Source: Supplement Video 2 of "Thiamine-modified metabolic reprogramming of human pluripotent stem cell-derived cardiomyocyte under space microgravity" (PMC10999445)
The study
The authors sent cardiomyocytes made from human pluripotent stem cells to the Tianhe core module of the China Space Station, kept them there for 6 days in microgravity or in an onboard centrifuge simulating 1 g, and compared the cells' structure, function and metabolism.

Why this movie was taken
It is the microgravity recording, paired with Supplement Video 1 (simulated 1 g). The cells are a 2D culture of purified cardiomyocytes differentiated from H9 human embryonic stem cells carrying the calcium sensor GCaMP6f (green, brighter when intracellular calcium rises). Single panel, fluorescence mode, one field of view; no other marker is described. Astronauts operated the microscope manually in three windows (15-24, 75-99 and 130-142 h of the experiment); which window this is from is not stated. Frame interval, real duration and scale are not given; about half of the file's 858 frames are repeats.

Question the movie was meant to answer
How do the calcium signal and spontaneous activity of these cells behave over time in microgravity?

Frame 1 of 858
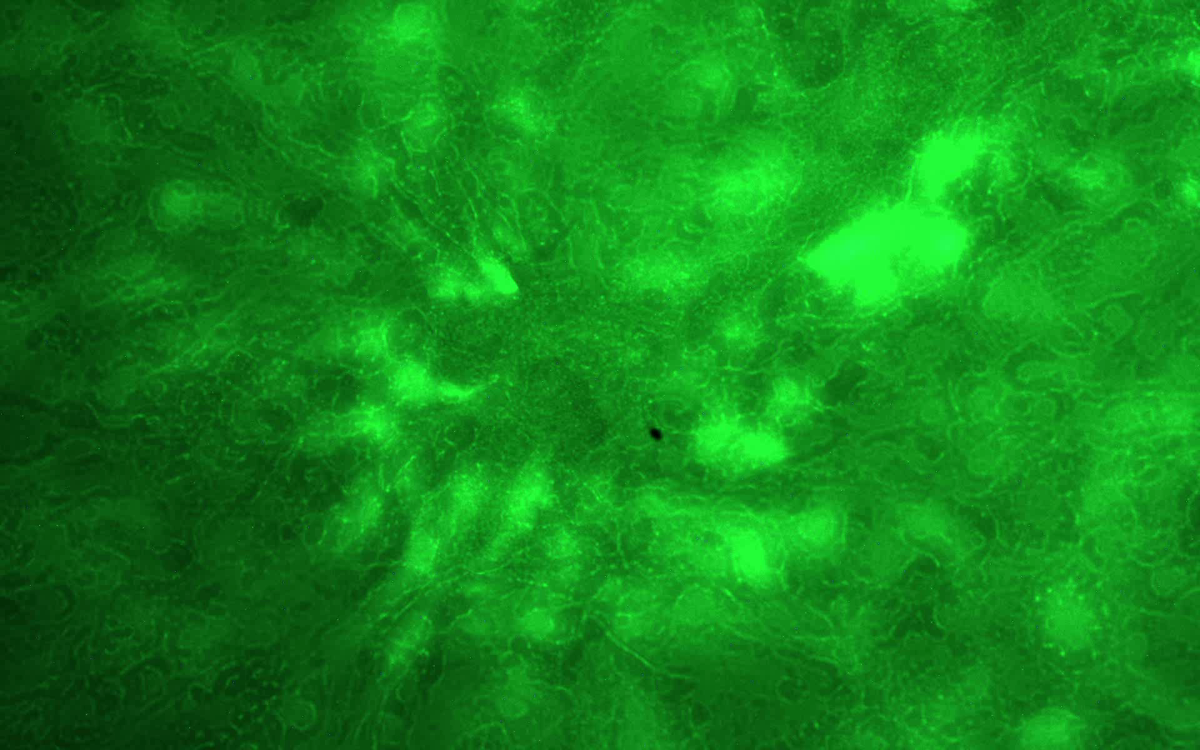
These human cardiomyocytes form a crowded, continuous sheet that should be able to beat without any nerve or pacing. In stem-cell-derived heart muscle, which is usually immature, spontaneous depolarisation opens L-type calcium channels. The entering calcium triggers ryanodine receptors to release more from the sarcoplasmic reticulum, and troponin binds it to start contraction. SERCA and the sodium-calcium exchanger then clear it, and gap junctions pass the excitation from cell to cell. GCaMP6f reports each cycle as a rise and fall in brightness, so the recording can test whether the sheet still fires in microgravity, how regularly, and whether its cells fire together.

At this instant the cells share a moderate GCaMP6f signal, with scattered much brighter cells and one near-saturated cluster. Those bright cells may hold more calcium, but they could equally express more sensor or be thicker or rounded up, and some blur suggests they lie above the focal plane. Around a dimmer, finely granular central area, probably thin, spread cytoplasm, elongated cells and fine strands point outward, perhaps along lines of tension. One frame cannot show whether the sheet is at rest or mid-transient; a shared rise and fall would reveal coupled beating, whereas persistently bright cells would suggest fixed differences.

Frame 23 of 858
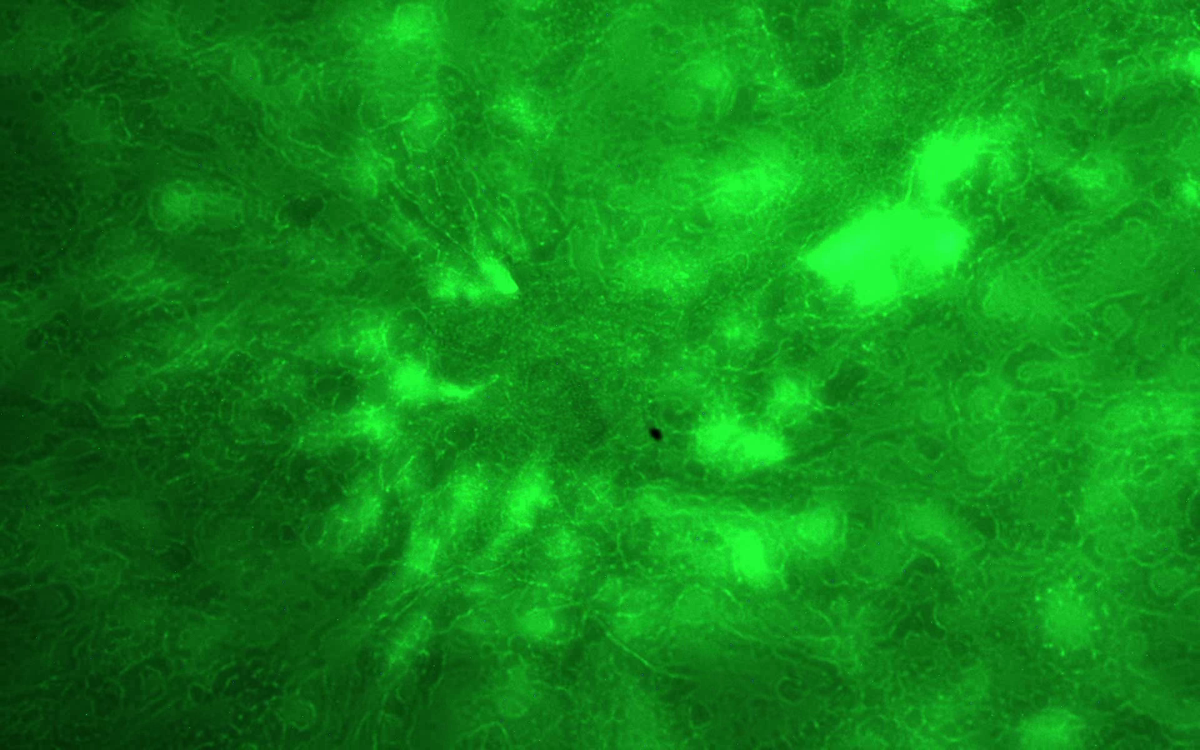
The sheet fires a calcium transient, so these cardiomyocytes are spontaneously active in microgravity. GCaMP6f first dims to a low near frame 11, so frame 1 caught the falling phase of an earlier transient. It then climbs within about four frames to a peak near frames 15-17 and by frame 23 is back to about its frame 1 level. The rise is probably L-type entry amplified by ryanodine-receptor release; the fall reflects calcium removal, though slow sensor unbinding also stretches it.

Cells across the field rise and fall together, which fits gap-junction coupling. By frame 13 the fan of elongated cells on one side of the central area has made about 70% of its rise, whereas the tissue around the large cluster has made less than half. Excitation may be spreading across the sheet, but cell-specific kinetics could mimic this. The brightest cells do cycle, yet stay brighter than their neighbours at the low point, so sensor level or thickness probably adds to their signal. Matching phases at frames 1 and 23 hint at a cycle of roughly 22 frames; regularity needs more beats.

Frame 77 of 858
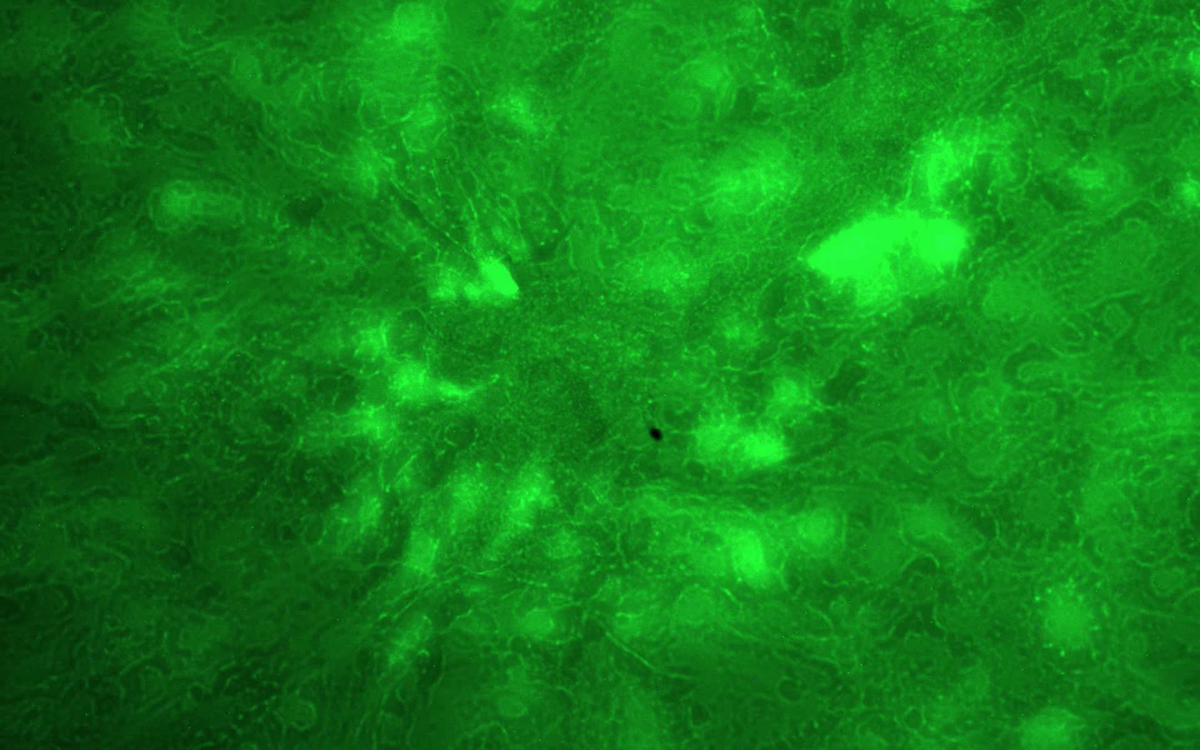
The sheet has fired again and is now starting another calcium transient, so its pacing looks steady. The matching upstrokes at frames 55 and 77 are 22 frames apart, and the peak near frames 58-61 falls two such cycles after the one near frame 16. Cells brighten within a few frames but take about a dozen to dim. This is the asymmetry expected when ryanodine-receptor release is abrupt and removal by SERCA and the sodium-calcium exchanger is slower, with sensor unbinding adding to the tail.

Frame 77 strengthens the case for spread. Between frames 74 and 77, the elongated cells on one side of the central area brighten, while the tissue beyond and around the large cluster across from them is flat or still dimming, as calcium from the previous beat is cleared. Sensor saturation cannot explain those different directions. Excitation probably reaches the leading cells first and then passes through gap junctions, although slow clearance on the cluster side could hide its onset, and the pacemaker site may lie outside the field.

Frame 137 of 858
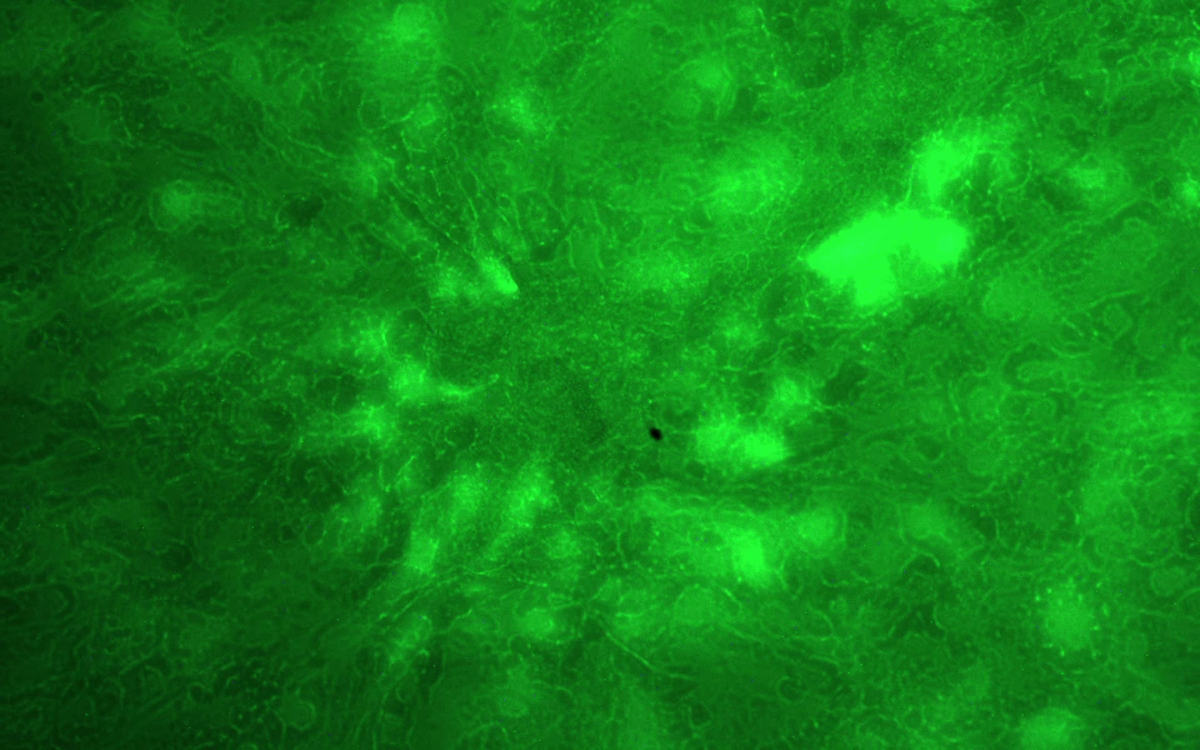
The sheet keeps the same slow calcium rhythm and activation order, and by frame 137 its cells are clearing calcium from another beat. GCaMP6f falls to a low near frame 121 and peaks near frame 126, about five 22-frame cycles after the peak near frame 16; by frame 137 it is close to its frame 115 level. The upstroke comes perhaps a frame later than strict 22-frame spacing from frame 77 would predict, but a new image arrives only about every two frames, so such a shift says nothing about the pacemaker.

At frame 123 the fan of elongated cells has made about 70% of its rise, while the tissue around the large cluster has made about half; it catches up by frame 126. A repeated order suggests a stable pacemaker and conduction route, although fixed differences in cell kinetics remain possible. The granular central area brightens little, probably because its cytoplasm is thin or sensor-poor, or because it cycles calcium weakly. Beat strength cannot be read in the clipped brightest cells, but unsaturated tissue peaks at much the same level as in earlier beats.

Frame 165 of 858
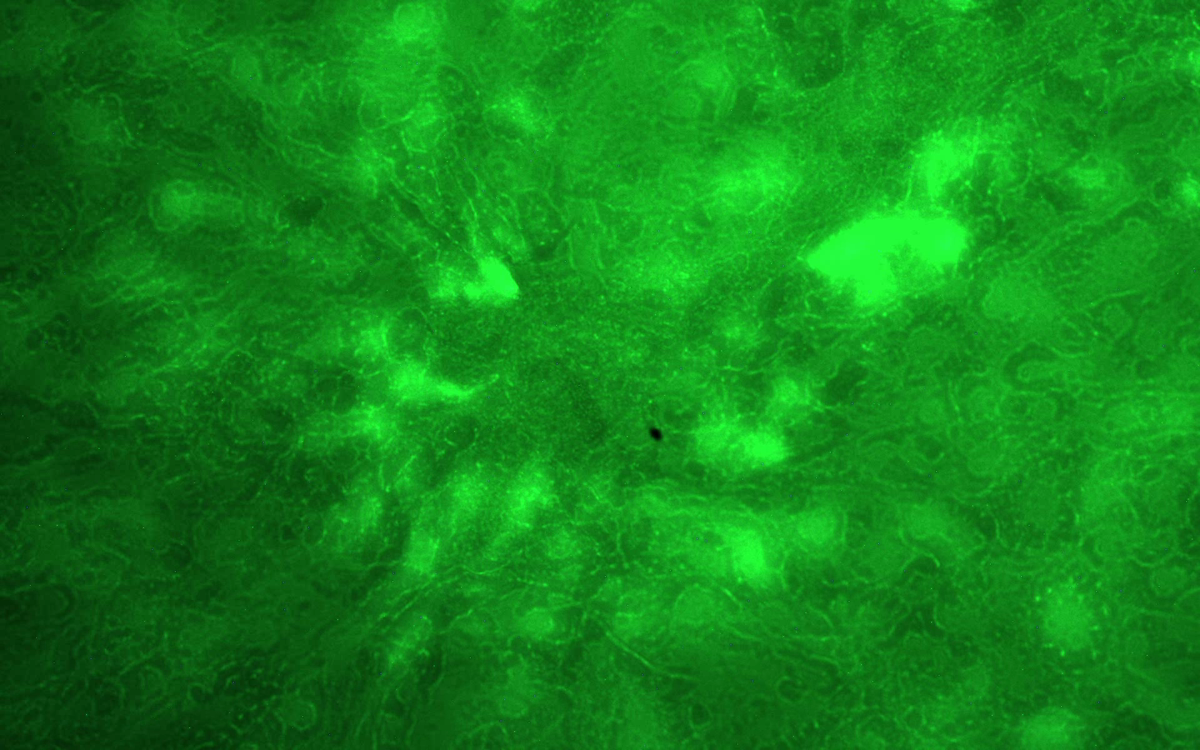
The sheet completes another calcium transient and starts the next, so its automatic rhythm persists without a visible pause. GCaMP6f is low near frame 141, high across the field from about 145 to 149, and mostly down by 156-160 as the cells pump calcium back into stores or out. Frame 165 catches an early upstroke, about four 22-frame cycles after the similar one at frame 77, so the cells show no slowing.

At frame 165 the elongated cells beside the central area have brightened since 161, including the wedge-shaped cell and one tapering toward the centre, while the tissue around the large cluster has barely begun to rise. At frame 151 the fan beside the wedge has lost about a third of its rise, against about a fifth around the cluster. Firing earlier and recovering earlier by a similar margin fits excitation spreading through gap junctions from a consistent side. The cluster itself still looks bright at 151, but it is clipped and bright even between beats, so its appearance says little about its clearance.

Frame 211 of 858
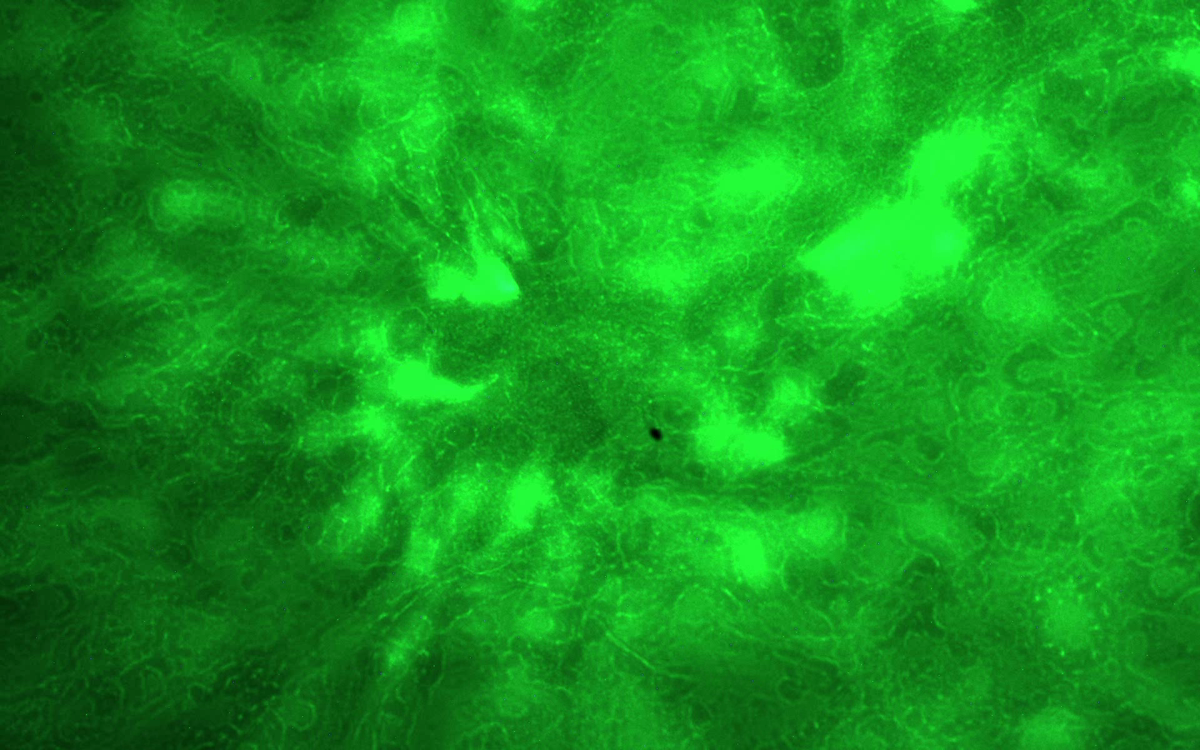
The sheet has completed two more cycles and is well into the next upstroke, so these cardiomyocytes still pace themselves steadily. The wedge-shaped cell starts brightening at about frame 207, about two 22-frame cycles after frame 165. By 211 most of the rise has happened, consistent with abrupt calcium release, whereas clearance took from about 192 to 205.

The peaks are staggered too. In the preceding beat, the elongated cells are already near their brightest by frame 189, while the cells across the central area gain until about 192; at 211 the early cells are again ahead. This agrees with repeated spread from one side, though slower release in the later cells could contribute.

One patch near the field's edge, beyond the central area, brightens much less than its neighbours, and a larger dark patch at the opposite edge hardly changes between 205 and 213. Either may hold non-myocytes or weakly cycling cardiomyocytes, although low sensor with blur from neighbours is also possible.

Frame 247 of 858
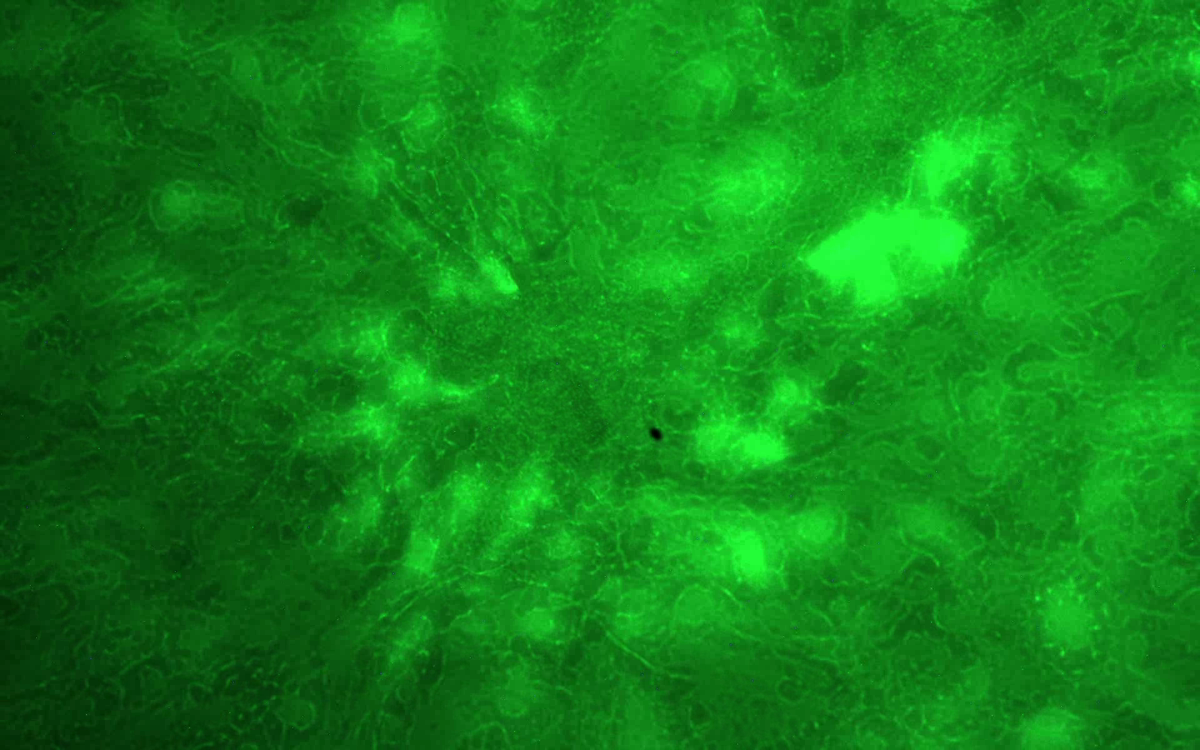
The sheet fires another beat on schedule, and by frame 247 its cells are nearly done clearing calcium. Frame 233 matches or slightly exceeds the late upstroke at 211, and 247 repeats the phase at 225, so the 22-frame rhythm still shows no drift.

At frame 231 the wedge-shaped and tapering cells have already flared and the fan beside them has made about 70% of its rise, while the tissue around the large cluster has made a little under half; by 233 it has joined them. Recovery is more even than it looks. At 245 the wedge and tapering cells still hold a third or more of their visible rise, no less than the tissue around the cluster, and by 247 both sides are nearly down. The cluster seems to stay lit because it is bright even between beats and clips at the peak, so the lag on the way up fits conduction without requiring slower removal there.

The dim edge patch again stands out at 231-239 and blends in afterward, so its weak response is reproducible. GCaMP6f shows calcium cycling here, not contractile force.

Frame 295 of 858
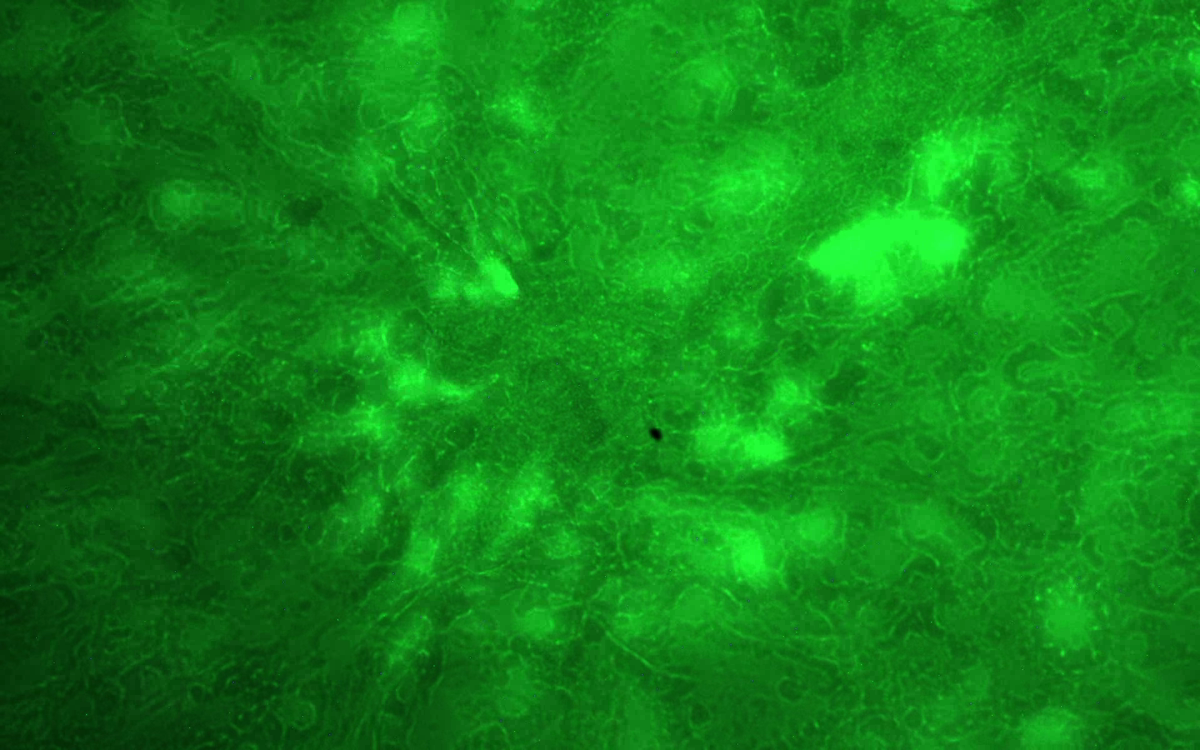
The sheet completes another transient and begins the next, so its automatic beating continues. By frame 276, the wedge-shaped and tapering cells have surged from their low at 273, as expected when L-type entry triggers abrupt store release. Clearance takes far longer, reaching a low around 293. Since the opening beats the low and the peak have both crept up by a few percent, leaving the size of each transient about the same. The granular central area, which hardly cycles, brightens as much, so the creep probably comes from the illumination or sensor rather than from calcium building up in the cells.

The fan of cells beside the wedge has levelled off between 276 and 279, while cells across the central area are still brightening. At 295 the wedge rises again as the tissue around the large cluster keeps dimming. The same side therefore leads both beats, probably through coupled spread from a stable pacemaker.

The upstroke at 295 comes a frame or two earlier than strict 22-frame spacing from 165 predicts, so the true cycle is probably slightly shorter than 22 frames rather than accelerating. The edge patch again responds weakly, seen at 276-281.

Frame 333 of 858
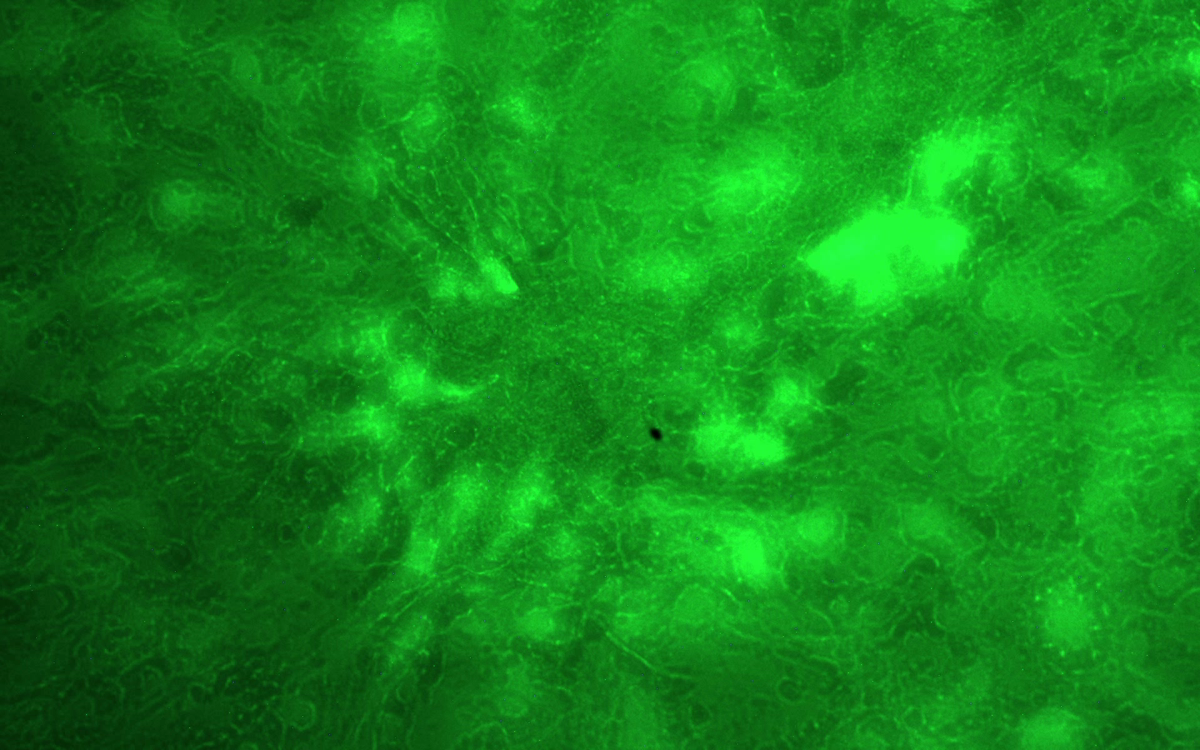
The sheet completes another full transient, and by frame 333 its cells have again cleared much of the released calcium. GCaMP6f reaches its low at frame 317, and most of the rise has happened by 319. The peak is near 322, followed by a slower decline through 333. The abrupt rise again fits channel-triggered store release, and the longer fall fits pumping and exchange.

At 319 the wedge-shaped and tapering cells have already flared strongly while the cells across the central area gain more by 322. At 330 the cluster still looks bright, but it and the tissue around it have lost about two-thirds of their rise, as much as or more than the wedge and tapering cells. The activation order is therefore preserved, probably through coupled spread, with no sign that the cluster recovers more slowly.

Frame 333 repeats the phase at 311. At 317, 22 frames after the clear upstroke at 295, the wedge is only just starting to rise. Counting from the first upstroke near frame 12, fourteen cycles still average about 21.8 frames. A new image arrives only about every two frames, so an upstroke can appear up to two frames early or late even if the pacemaker cells are perfectly regular.

